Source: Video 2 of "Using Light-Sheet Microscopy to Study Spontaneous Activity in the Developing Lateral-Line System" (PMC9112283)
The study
The authors use light-sheet microscopy and genetically encoded calcium indicators to study calcium in cells of the developing lateral line of living zebrafish larvae, without applied stimuli. Larvae are anaesthetised, pinned and injected with α-bungarotoxin to suppress movement.

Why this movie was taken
To test whether the microscope can follow calcium in hair cells of one neuromast (a superficial cluster of hair cells) at day 3, when most are immature. Hair cells express cytosolic GCaMP6s (myo6b promoter), brighter when calcium rises. Single panel, partial maximum projection of volumes taken every 3 s for 900 s with one arm of the microscope. Grayscale intensity is shown in the FIJI '16 colors' table: blue is low; yellow, red and white are higher. No drug is mentioned. Scale bar 5 µm; playback 90× real time.

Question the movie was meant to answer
Does calcium in developing hair cells change over time without external stimulation, and if so, in which cells and with what timing?

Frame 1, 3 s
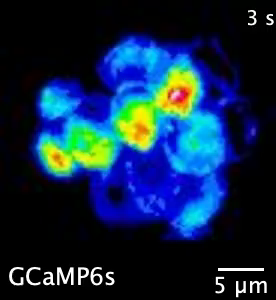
A neuromast is a small sense organ in the skin that detects water movement. Its hair cells, surrounded by supporting cells that are unlabelled here, carry an apical bundle whose deflection opens mechanotransduction channels. In mature cells the resulting depolarisation opens CaV1.3 channels, and calcium entry drives glutamate release from ribbon synapses onto afferent neurons. Pumps, mitochondria and the ER then help restore low cytosolic calcium. At day 3 much of this machinery is still being assembled, so the experiment asks whether these cells generate calcium signals without a stimulus, perhaps through early CaV1.3 activity, resting transduction current or store release.

At the start the hair cells are not in a common state. Four cell bodies give strong GCaMP6s signal: two neighbours near the middle of the cluster, one of them the brightest, and two touching at one edge. Other cells are intermediate, while a broad region beside the central cell is faint, with only weak patches. The bright cells may hold higher calcium, but they may simply express more sensor or overlap in the projection; one frame cannot separate these. Changes within each cell will be the test, although 3 s sampling would blur or miss brief spikes.

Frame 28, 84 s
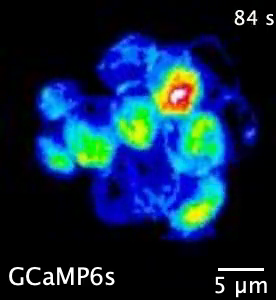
Individual hair cells are raising and lowering their calcium without an applied stimulus, each largely on its own schedule. The central cell reaches the display maximum by 12 s, falls by 24 s, then rises again around 30-36 s and 60 s before dropping below its starting level by 78 s. Its bright neighbour dips by 27 s, surges between 48 and 57 s, and after a short dip at 78-81 s jumps back, so the two do not share one transient. The small edge cell brightens by 48 s and drops sharply after 72 s. The elongated cell brightens by 15 s, fades, and brightens again by 84 s; the large cell beside it rises briefly at 36 s, is low at 63-72 s and shares the late rise, a pairing that could be coincidence.

Expression level cannot change this fast, so part of the initial brightness difference was calcium. Opposite changes in neighbours also argue against a simple focus shift or bleaching. The central cell's successive rises, each starting before the last has cleared, point to repeated entry or store release. CaV1.3 is a plausible route: developing neuromast hair cells have spontaneous presynaptic calcium signals, abolished by isradipine where this was tested (PMC6879205), but no blocker is used here. The faint cells give no clear transient, perhaps because they are less mature or low in sensor.

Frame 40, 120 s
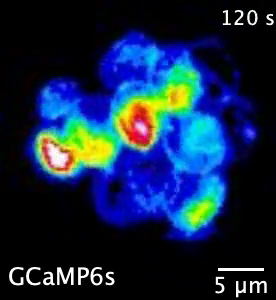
The active hair cells continue to produce calcium signals at their own times, and the central cell again shows repeated bouts. It climbs from 84 s to a peak near 102 s, partly recovers by 114 s, then rises steeply again by 120 s. A second rise before full recovery supports renewed calcium delivery, through channels or from stores, rather than one slowly clearing load. Its bright neighbour falls meanwhile, mostly before 102 s.

The small edge cell instead ramps up after 90 s, reaching the top of the display range by 120 s. Such a ramp could be bursts summing faster than pumps and mitochondria clear them, blurred by the slow sensor. The cell touching it brightens only modestly.

The large cell stays bright until about 96 s and then fades gradually, while the elongated cell dips by 108 s and partly recovers, weakening the earlier pairing. The faint cells remain quiet, so the activity looks largely cell-intrinsic; its source remains untested.

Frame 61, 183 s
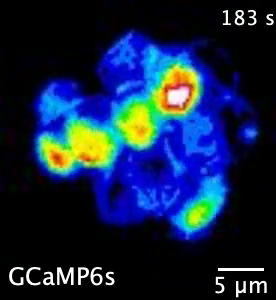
The hair cells hand over the leading role: the central cell ends a strong calcium bout while its bright neighbour builds a new one. The central cell stays high until 129 s, falls steeply by 141 s, then produces smaller rises near 150 and 168 s. The steep fall takes about 12 s, as quick as the fall after its first peak, so this cell clears calcium fast and its longer active spells probably need repeated delivery. The smaller rises suggest weaker or more widely spaced bouts of entry or store release.

The neighbour climbs by 144 s, partly relaxes by 165 s, then reaches the top of the display range by 180 s. Successive rises with incomplete recovery resemble summing bursts. These two cells have often moved oppositely, but the last surge comes without a matching central fall, so coupling is unproven.

The small edge cell falls quickly, then fluctuates around an intermediate level, while the cell touching it brightens slowly. The large cell partly recovers by 162 s and then dims markedly. The faint cells remain quiet.

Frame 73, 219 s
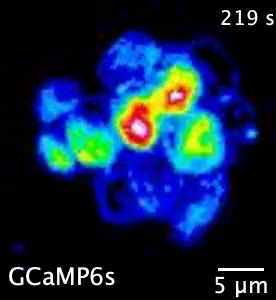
The central hair cell shuts off its calcium supply and restarts it within about 25 s. Its signal collapses by 189 s, losing most of its excess within about 3 s, which shows that GCaMP6s can follow a rapid loss here and that entry or release had been holding the level up. After a low near 195 s, it climbs from 204 s to the display maximum by 219 s, probably as channel openings or store release outpace clearance. Its neighbour stays high through both phases until a modest fall after 213 s, which weakens any simple alternation between them.

The large cell, last seen dimming, brightens slowly from about 204 s and then jumps after 213 s, showing its machinery can re-engage after a quiet period. The elongated cell stays bright until 210 s and is faint by 216-219 s. The cluster stays in place and the neighbouring faint cells keep their brightness, so this is probably a real loss of calcium. The small edge cell declines mainly after 204 s; the cell touching it fades gradually, again without a shared rhythm.

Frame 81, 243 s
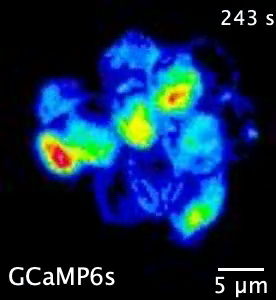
Two hair cells end their calcium bouts while another begins one, again without a common trigger. The central cell stays near the display maximum until 234 s, then falls steeply by 240 s. As after 129 s, a sustained high level gives way to rapid loss, as expected if calcium delivery stops and pumps and mitochondria take over. The large cell peaks at 222-225 s, its strongest signal so far, and declines to a low level by 243 s, starting earlier than the central cell. Their overlapping falls need not mean coupling. The neighbour surges briefly at 222 s, then settles lower.

The small edge cell dips, then climbs from 222 s to the top of the range by 234 s, faster than its earlier ramp, perhaps through denser channel openings or store release. The cell touching it dims slightly, so calcium is not visibly spreading between them.

The elongated cell recovers modestly at 222 s and brightens further at 243 s, while the faint cells beside it hold their level, so renewed delivery fits better than movement.

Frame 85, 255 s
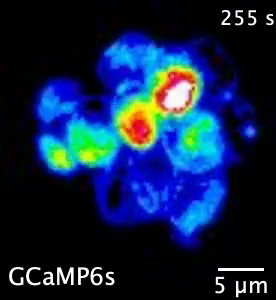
The two middle hair cells now load calcium together, the clearest departure so far from their frequent opposition. The neighbour climbs at every time point, its core reaching the display maximum by 249 s, while the central cell, which had stopped its bout only by 240 s, reverses and ramps more gently. Steady climbs over 12 s fit repeated entry or store release outpacing clearance. A shared trigger is possible, but one overlap cannot establish coupling, and glow from the neighbour cannot easily explain a rise in the central cell's own core.

The small edge cell declines throughout, as expected when clearance exceeds delivery, while the cell touching it brightens modestly late on. These opposite trends rule out a cluster-wide brightness change. The large cell partly recovers, mainly in patches.

The elongated cell holds its signal until 249 s, then drops by 252 s and stays low. It keeps its position and the faint cells beside it do not dim, so the abrupt fall is probably a real stop in delivery followed by quick clearance.

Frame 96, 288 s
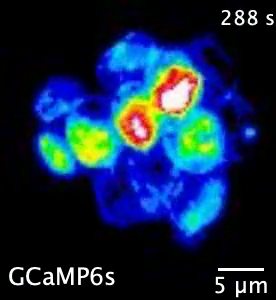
The two middle hair cells lose their brief agreement, each interrupting and resuming calcium delivery at different times. The neighbour falls sharply by 261 s while the central cell climbs. The neighbour then recovers by 267 s and stays near the display maximum, whereas the central cell peaks around 267 s, declines until 285 s and rises again by 288 s. Their overlap at 267 s rules out strict alternation, and their differing courses weaken the idea of a shared trigger. The neighbour's dip, followed by recovery within about 6 s, probably reflects a short pause in entry or store release, with clearance briefly winning.

The large cell flickers, then jumps between 267 and 273 s and holds a plateau, as if renewed delivery had come to balance extrusion. Its signal forms a C around a dimmer area, possibly the nucleus. The small edge cell rises to about 273 s and then fluctuates downward, while the cell touching it gains calcium slowly through 288 s. The elongated cell recovers modestly from 273 s.

A faint cell beyond the middle pair brightens slowly from about 267 s in one part of its body. Its rise is small but shows that low signal does not mean complete silence; the other faint cells remain quiet.

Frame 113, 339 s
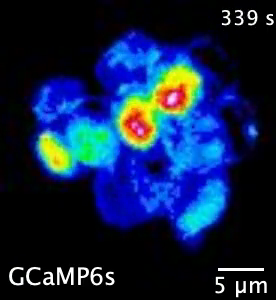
The active hair cells go through another round of calcium delivery, and most have lost signal by its end. The central cell rises to 294 s, drops steeply by 300 s, then refills, reaching the display maximum across most of its body by 321 s. The neighbour declines slowly until about 315 s and partly recovers by 330 s. The small edge cell climbs after 306 s to a peak near 321 s, while the central cell is also rising, yet the cell between them does not rise with them, so calcium is not visibly passing through it. Coincidence or a shared trigger remains possible.

The large cell dips, recovers from 303 to 309 s, then empties, probably as delivery stops and pumps prevail. The elongated cell rises later, peaking near 330 s. The faint cell beyond the middle pair loses its slow rise by 306 s.

Between 330 and 339 s both middle cells and the elongated cell drop together. Clearance could do this within 9 s. The cluster does not shift and the small edge cell fades little, so a movement artefact is unlikely, but such a brief overlap cannot show a common cause.

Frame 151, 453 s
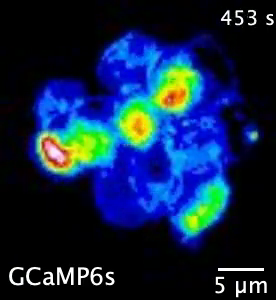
The small edge cell gives its strongest calcium signal so far, as two bouts in quick succession. It nearly empties at 369 s, recovers briefly by 378 s and stays low until 414 s, then fills the display range across most of its body by 435 s. It loses about half of that by 441-444 s and refills by 453 s. The quick loss shows that this large load can be cleared within about 6 s, so the high level at 453 s reflects renewed delivery rather than slow clearance.

The cell touching it brightens at 435 s mainly where they meet and much less in its far interior, so glow or overlap explains most of that rise.

The central cell fluctuates until 396 s, then stays near the display maximum with brief dips until 441 s before falling steeply by 453 s. Its neighbour peaks near 357-360 s, sags to about 390 s, and recovers by 429 s before falling by 447 s. Three cells are therefore high together around 435 s, but the elongated cell peaks near 411 s, dips at 429 s and rises again by 453 s, which argues against a cluster-wide trigger. The large cell stays mostly low.

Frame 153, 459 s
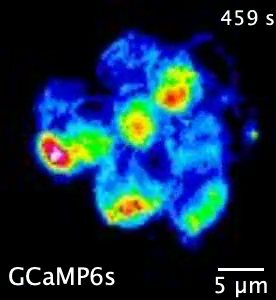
A faint hair cell that had stayed quiet until now, between the touching pair and the elongated cell, abruptly generates a large calcium signal. A small patch near its outer margin lights up at 456 s. By 459 s that margin is high in the display range, and a rise reaches about two fifths of the cell body. The other cells keep their shapes and positions, so movement is an unlikely cause.

This cell therefore has enough GCaMP6s and a working calcium source, which weakens, for this cell, the earlier idea that its silence meant immaturity or low sensor. The localised start suggests entry or release near the margin, followed by spread inward. Hair-cell bases generally lie peripherally, so clustered CaV1.3 channels there are plausible, but store release or thicker cytoplasm could give the same pattern.

The large cell begins a modest recovery, and the small edge cell holds its high load with no net clearance. The middle cells barely change, so there is no sign of a cluster-wide trigger.

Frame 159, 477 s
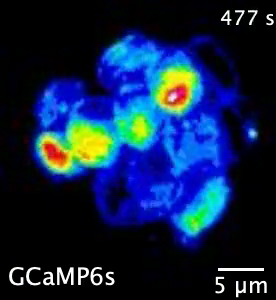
The previously quiet hair cell fills with calcium and then clears it within about 6 s. From the outer margin the rise covers nearly four fifths of the body by 462 s and all of it by 465-468 s. Diffusion alone should cross so small a cell faster, so sustained entry or store release that recruits further release probably drove the spread. The signal falls by more than half by 471 s and is near its resting level by 474 s; by 477 s it lies about a fifth below the level just before the event. The central cell has already shown that GCaMP6s follows falls this fast, so strong extrusion and mitochondrial uptake are enough. Damage with sensor leakage cannot yet be excluded; return of the resting signal would argue against it.

Supporting cells imaged separately in this study give similar rare transients, some starting at a margin, filling the cell and fading within seconds. This faint cell may therefore be a young hair cell still behaving like its precursors, which is a guess.

The small edge cell stays near its peak until 465 s before falling, while the cell touching it loads gradually. The central cell's neighbour climbs by 471 s as the central cell fades, and the faint cell beyond them brightens modestly by 477 s. These differing courses rule out a cluster-wide fade.

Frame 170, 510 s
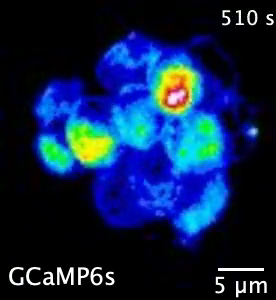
The large hair cell re-engages its calcium supply after a long quiet stretch. It stays low apart from a slight lift at 480-483 s, begins to brighten by 504 s and jumps by 510 s, strongest in separate patches around its body. Patches could reflect local entry or store release, or cytoplasm packed around the nucleus.

Meanwhile the small edge cell winds down unevenly: it drops by 483 s, partly refills at 495-501 s, then falls steeply. The cell touching it dips only slightly and stays high, so its supply appears largely independent. The central cell loses signal after 486 s, while its neighbour climbs to the display maximum by 486-492 s, sags until 501 s and then returns there.

The cell that fired and collapsed gives no second transient. It stays slightly below its earlier level until about 501 s, and by 507-510 s its resting signal is back close to that of the first minutes of the movie, with its outline intact. This recovery argues against sensor leakage or lasting damage, and suggests that the dip was clearance overshooting after a large load.

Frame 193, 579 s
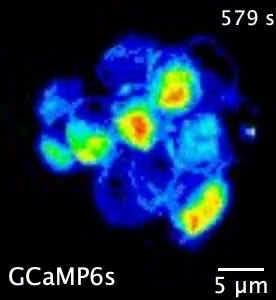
The large hair cell completes the bout it had begun, while calcium delivery passes to other cells. Its patchy signal fills most of the body by 522 s, drops back by 534 s and is faint by 555 s before a small recovery. Patches reappear in similar places during the fall, so thicker cytoplasm or nearby stores fit better than one travelling wave.

The central cell flashes at 531 s: its signal nearly doubles within 3 s and is back by 534 s, while its shape and the other cells do not change with it. Such a flash is probably a short burst of entry or release, and similar ones could fall between samples.

The touching pair rise together to a peak near 552 s and fade by 567 s. The larger partner brightens well beyond their contact, so this is its own signal. This weakens the previous idea of independent supplies, though coincidence is as possible as coupling.

Apart from its flash the central cell stays low until it climbs to 579 s. Its neighbour empties by 543 s and refills over the same later period. The elongated cell gives a transient near 546 s, dips while the pair peaks, then gives a larger one by 579 s, arguing against a cluster-wide fade.

The cell that fired once stays at its resting level with its outline intact.

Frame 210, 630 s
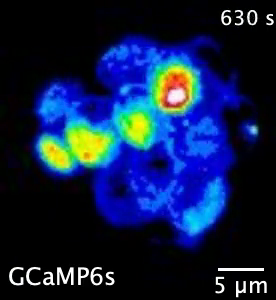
The two middle hair cells load calcium together again, then part because only one keeps its supply running. Both climb to the display maximum by 597 s; the central cell then loses much of its signal within 6 s while its neighbour stays high. Delivery through channels or from stores has probably stopped or slowed in the central cell, letting clearance win. Both are low at 609-615 s and rise by 621 s, so a shared trigger remains possible, but coincidence is too.

The central cell stays active after its rapid fall, showing again that a fast loss of signal needs no damage. The cell that fired once gives no second transient and keeps its resting signal.

The touching pair first diverge: the small edge cell rises to 594 s as its partner fades. By 630 s both are brighter, the small cell jumping after 621 s and its partner recovering more gradually. The elongated cell peaks at 582-588 s and winds down despite a small rebound at 612 s; the large cell fades to weak patches. These opposing courses argue against a cluster-wide fade.

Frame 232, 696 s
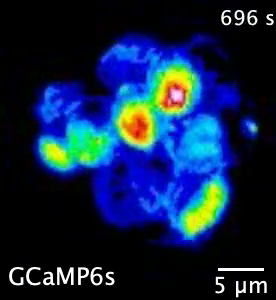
The large hair cell fires a new calcium bout while the central cell is winding down, and the central cell then rebuilds as the large one goes quiet. The large cell brightens strongly by 642 s, peaks near 651 s, and is low by 663 s. Its brightest zones again occupy the same places, supporting thicker cytoplasm or fixed entry or release sites over a travelling wave.

The central cell bottoms out near 651 s, then climbs through 696 s, probably as repeated delivery outpaces clearance. Its neighbour stays near the display maximum until 675 s, drops sharply by 684 s, and partly refills, resembling its earlier brief pauses in supply.

The elongated cell brightens first at one end, fills by 675 s, dips with the neighbour, then recovers. The central cell's rise during that dip argues against a cluster-wide loss. The small edge cell surges between 663 and 675 s while its partner dims, weakening the case for coupling. The cell that fired once remains low, its outline intact.

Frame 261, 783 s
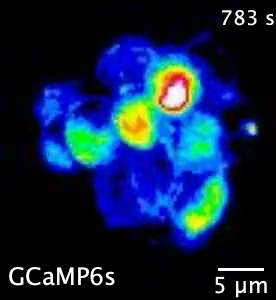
The touching pair go through two rounds of calcium delivery nearly in step. Both cells peak near 711 s, dim by 753 s and rise again by 768 s. By 783 s the small edge cell has lost almost all its signal while its partner keeps much of its own. This partly revives the shared-trigger idea that the 696 s note had weakened, but the unequal ending shows that each cell still sets its own balance of delivery and clearance. Glow from the small cell could exaggerate its partner's rises only near their contact.

The middle cells also share a rhythm: both dip at 726 s, recover by 741 s, dip at 768 s and rise by 783 s. The central cell's swings are far larger, probably because the neighbour's supply never stops for long. Both dips come while the touching pair are bright, arguing against a cluster-wide fade.

The elongated cell fluctuates on its own course. The large cell stays low until its usual patches brighten modestly at 783 s. The cell that fired once remains quiet.

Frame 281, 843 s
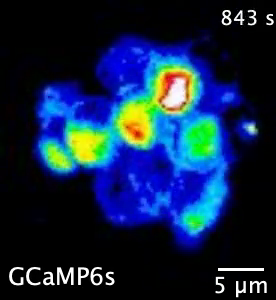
The two middle hair cells trade calcium supply again, breaking the shared rhythm of the last interval. The one nearer the touching pair dips by 795 s, then climbs to the display maximum by 822 s, just as the other drops steeply from near its own maximum. By 834 s both have reversed, and by 843 s the outer one is back at maximum. A brief halt in entry or store release, followed by renewed delivery, would explain its dip; inhibition between the cells is possible but unproven.

The large cell fades by 792 s, jumps by 813 s and stays elevated after a peak at 816-822 s, so its delivery probably now nearly matches clearance. The elongated cell drops abruptly by 789 s, recovers late to a peak at 834-837 s and falls by 843 s; it stays in place, so these are probably real stops and starts in delivery.

The small edge cell nearly empties by 786 s and then makes small swings. Its partner surges at 837 s across its interior while the small cell is still low, which weakens the shared trigger revived earlier. The cell that fired once remains quiet and intact.

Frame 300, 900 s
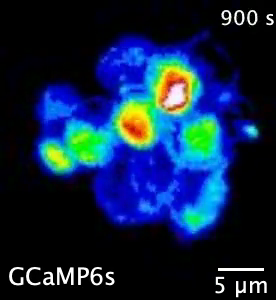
The active hair cells are still running independent calcium bouts when recording ends. The elongated cell surges by 855 s, fades within 9 s, then builds a second, weaker signal that peaks at 888 s and is gone by 900 s. The large cell beside it stays high until 861 s, empties by 873 s and jumps back only by 900 s, so the two diverge, with no common trigger.

The middle cell nearer the touching pair winds down until about 876-885 s, then refills steeply. The outer one stays near the display maximum, so its delivery probably keeps pace with clearance. The small edge cell peaks at 849 and 870 s, drops by 891 s and partly rebounds, while its partner shows only a small rise near 876 s.

Across the movie, calcium changes without an applied stimulus in several cells, mostly on their own schedules, with occasional overlaps that do not prove coupling. The cell that fired once gives no second transient but keeps its resting signal and outline to the end, which makes lasting damage unlikely. CaV1.3, transduction current and store release remain candidates, because no blocker was used here.

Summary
Hair cells keep cytosolic calcium low by balancing entry and store release against pumps and organelle uptake. In this neuromast, several immature cells repeatedly tip that balance without an applied stimulus. The central cell makes three successive rises within the first 60 s and goes on alternating steep rises and falls, strongest before about 440 s; one flash at 531 s is over within 3-6 s. Its outer neighbour increasingly stays near the display maximum, with brief pauses such as 255-267 s, 684 s and 822 s, so its supply probably seldom stops for long. The small edge cell surges around 120, 234, 435 and 453-465 s, and its touching partner changes less, apart from its own surges near 552 and 837 s. The large cell is quiet for long stretches between bouts, the strongest at 222-228 s and others near 522, 648 and 816-861 s. The elongated cell follows its own course, strongest at 582-588 s. One silent cell fires once, at 456-474 s, and returns to rest. A faint cell beyond the middle pair shows small slow rises near 282 and 477 s; the other faint cells give no clear transient. Longer active spells suggest repeated or sustained delivery, although slow GCaMP6s and 3 s sampling would merge brief spikes.

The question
Calcium in developing hair cells does change over time without an applied stimulus. The movie answers this clearly for occurrence and location, and partly for timing. Six cells fluctuate repeatedly and one fires once. The shift of strongest signal from the small edge cell (453 s) to the outer middle cell (630 s), and the large cell's dimming and return (453, 900 s), show this. The cluster shifts by little more than 0.1 µm, and neighbours often change oppositely, so focus or drift cannot explain the pattern. Timing is irregular and mostly independent: over the whole recording the two middle cells are uncorrelated (r about 0.04), and the small edge cell and its partner's far interior correlate no better than expected by chance (r about 0.2). The source is not tested here. In other work spontaneous presynaptic signals are larger and more frequent at 3 than at 5 days, and isradipine abolished them in a 6-day neuromast (PMC6879205), which favours CaV1.3. The α-bungarotoxin used for paralysis also blocks the cholinergic receptors through which efferent fibres inhibit these cells (PMC8545859), so efferent inhibition is probably not shaping the bouts. Illumination and mounting could themselves stimulate cells, and maturity and spike rate remain unknown.

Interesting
The solitary transient begins at one margin, fills the cell within about 12 s and clears by 474 s. The resting signal dips by about a fifth and then returns close to its early level by 507-510 s, so lasting damage is unlikely. Supporting cells filmed separately in this study show similar rare, brief transients, so this may be a young hair cell that still signals like its precursors. I am confident of the event and the recovery, not of this identity. Maturity and supporting-cell markers in the same cell would test it.

The touching pair sometimes rise together (about 552 and 714 s) yet often diverge, and glow where they meet inflates their apparent agreement. They could be sister cells, which in neuromasts develop opposite bundle orientations (PMC5388538), but nothing here shows that they influence each other. Lineage tracing and shuffled-trace correlations over longer recordings would test it.

The outer middle cell stays near maximum for long periods, whereas the large cell fires intermittently. This could reflect maturation or different channel numbers. The difference is clear in this movie; its meaning is uncertain. Bundle and ribbon labelling, followed by separate isradipine, transduction-channel block and store depletion, would test it.

